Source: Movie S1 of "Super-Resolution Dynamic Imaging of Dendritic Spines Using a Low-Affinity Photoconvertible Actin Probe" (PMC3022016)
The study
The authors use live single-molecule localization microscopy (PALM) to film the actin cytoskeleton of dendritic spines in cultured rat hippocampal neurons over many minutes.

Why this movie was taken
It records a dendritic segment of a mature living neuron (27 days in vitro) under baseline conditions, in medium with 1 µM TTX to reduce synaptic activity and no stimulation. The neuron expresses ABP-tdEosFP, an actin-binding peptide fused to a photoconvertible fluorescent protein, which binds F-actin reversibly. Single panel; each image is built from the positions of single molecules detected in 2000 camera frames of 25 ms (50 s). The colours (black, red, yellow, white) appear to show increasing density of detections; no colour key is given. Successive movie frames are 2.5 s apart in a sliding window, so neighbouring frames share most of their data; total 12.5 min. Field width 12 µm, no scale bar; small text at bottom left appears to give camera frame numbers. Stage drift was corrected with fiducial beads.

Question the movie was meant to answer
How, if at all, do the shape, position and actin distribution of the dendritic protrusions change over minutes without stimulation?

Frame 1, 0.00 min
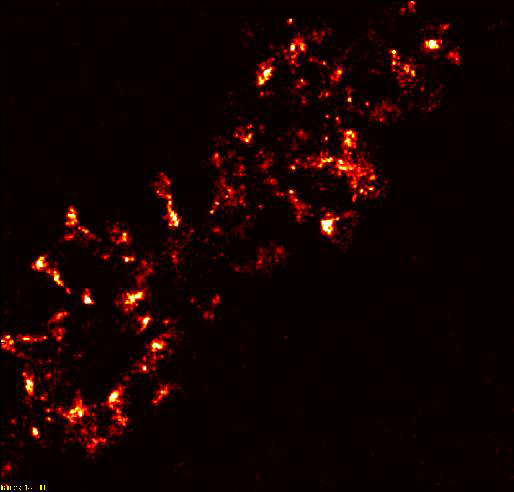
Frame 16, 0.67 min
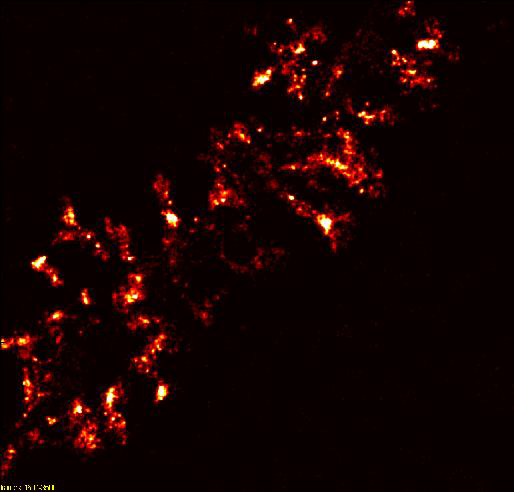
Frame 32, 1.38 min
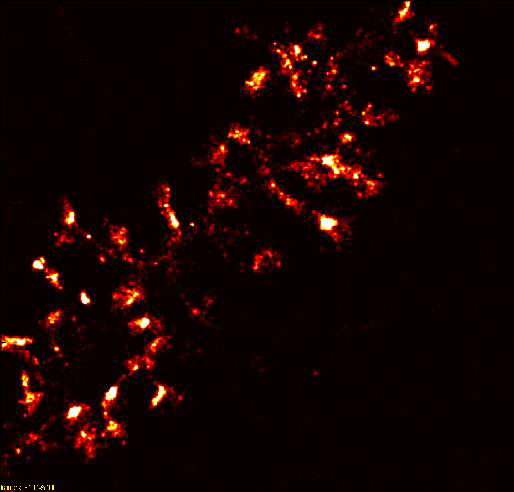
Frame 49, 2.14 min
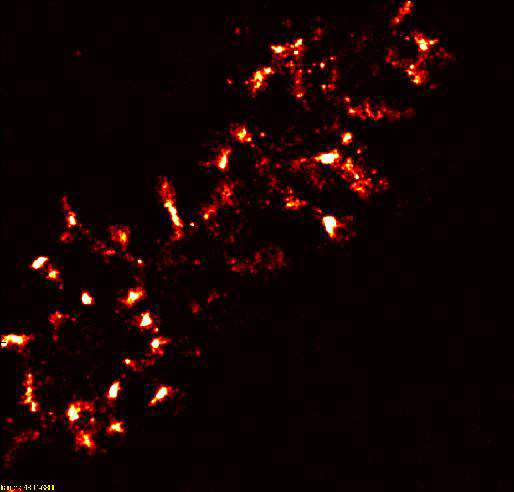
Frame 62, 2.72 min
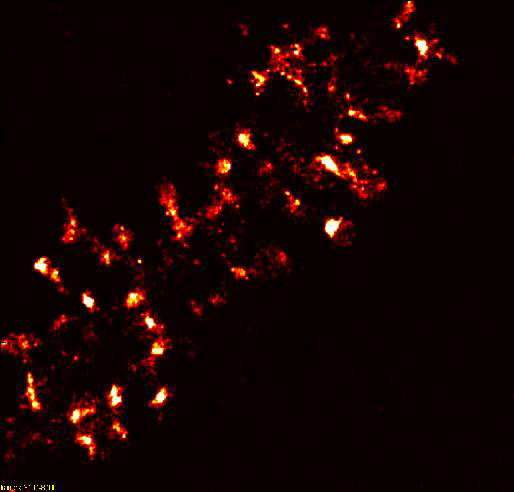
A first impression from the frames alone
A compact F-actin focus at the apparent foot of a slender spine persists for 12.5 min while the spine's head actin is reshaped. Seen: a focus about 0.2 µm across appears in every sampled frame. It stays collinear with the tip and beaded strand, even though the strand rarely reaches it (nearest around 0.36 min and again at the end). It sharpens and dims, and is weaker from about 11 min, but never spreads into a strand or meshwork as most other foci do. Established: actin patches have been described in dendritic shafts and at spine bases. Inference: this could be a long-lived basal patch that anchors the spine or gates entry to its neck, renewed in place on a different schedule from the head. The notes treat foci mainly as heads and do not single out this stability.

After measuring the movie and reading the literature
A lasting actin spot beside a slender spine
One tiny actin spot, roughly in line with a slender dendritic spine, stays visible for the whole 12.5 minutes while its size, outline and brightness change, but the movie cannot show whether it is the foot of that spine or a separate small protrusion.

Dendritic spines are built on actin, and a long-lived actin spot at a spine's foot could matter for anchoring or for traffic into the neck. The first reader proposed such a basal patch, renewed on a schedule different from the head. The tests this needs (a membrane marker, actin turnover, perturbation) cannot be run here, and the one that could, the separate schedule, came out against.

The spot itself is real. It has a clear peak in 281 of 281 frames. After registration it is 1 of 842 tracks that spans the movie, and the most isolated of the 22 longest, about 0.03 µm² at half maximum. That rank needs a link of at least 8 px; shorter links break it at frame 123. There, at 5.0-5.5 min, it looks double, but 9 of 9 local patches shift right by 6-10 px in the same interval, so the 50 s window probably mixes two positions. A bead is unlikely, since it travels about 0.58 µm, mostly with the dendrite, and changes shape.

It is less special than proposed. Its brightness varies more than the spine's (CV 0.29 against 0.14), at least two other foci keep their area steadier over 160-197 frames, and in Movie S3 nine foci last the whole film. The reader's refutation test is therefore partly met.

Whether it is the spine's foot cannot be decided. It lies within 200 nm of the spine's axis in 12 of 15 windows, 0.4-0.9 µm from the strand, which suits published neck lengths. Its intensity follows the spine's (r=0.67, detrended 0.58, n=15), and 1 of 99 control pairs elsewhere does as well; but the pair was picked afterwards and shared focus could produce this. Motion is not uniquely coupled, no bridge stands out, and faint signal also leads south. I put lower neck or base at about 50%, a separate small spine at 30%, a shaft patch at 18%.

The source paper does not report such foci in the text read or in Figs 2-6, S1 and S2. Van Bommel et al. (PMC6669925) already describe actin patches of this size, 23% at spine bases, that stay in place for at least 60 min while their actin turns over. The probe here exchanges within about 40 s, so persistence does not show stable filaments. What is left as new is one unreplicated covarying pair.

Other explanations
1. Separate short or end-on spine, or small head with its neck out of plane: about 30%. For: compact, isolated, 0.13-0.24 µm, faint signal south towards the haze; images project a slice about 500 nm deep. Against: small beside live heads of 600±180 nm; covariation with the slender spine.
2. Shaft actin patch or shaft synapse in line by chance: about 18%. For: such patches are common (3.5 per 10 µm), 0.02-0.5 µm² and persistent; this one is about 0.031 µm². Against: covariation; the shaft outline is not visible, so it cannot be placed.
3. Bead, stuck fluorophore or drift artefact: about 2%. Against: moves with the dendrite after bead-based correction, elongates, and varies in brightness.
4. Two successive foci at 5.0-5.5 min (a question of continuity, compatible with any identity above): unlikely but not excluded. The field shifts by a similar amount then (9 of 9 patches), yet short-link tracking breaks there.

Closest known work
Nearest, opened by keyword passages: PMC6669925 (van Bommel et al., EMBO J 2019). Dendritic F-actin patches in hippocampal neurons, 0.02-0.5 µm², about 23% at spine bases; in time-lapse they do not move and persist at least 60 min (Fig EV3); FRAP shows mobile and stable pools as in spines. Same: cell type, size range, lasting density, spine-base location as a class. Differs: STED of phalloidin and spinning-disk of chromobody, cell fill and synaptic markers, DIV16-21, no PALM; the passages read do not compare one patch with its own spine's actin. Left as new: only the covariation in one pair here, not established.
PMC2771285 (PLoS ONE 2009, PALM tracking of spine actin), keyword passages only: those returned do not describe a persistent basal focus.
PMC5107894 (periodic F-actin in necks): search result only, not opened.

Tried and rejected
Unregistered or short-link tracking: breaks at frames 123-124; persistence is full only with links of 8 px or more after registration. Hand-over between two foci: disfavoured by the field shift, not excluded. Bead or static artefact: rejected. Actin bridge towards the spine: not resolved. Motion coupling unique to the spine: not shown; landmark registration may accumulate error. Separate schedule from the spine: came out against. S2 as membrane control: does not contain this structure. Corrected from my first version: the longest S4 track is not the isolated compact focus; that one is linked only for frames 102-191.

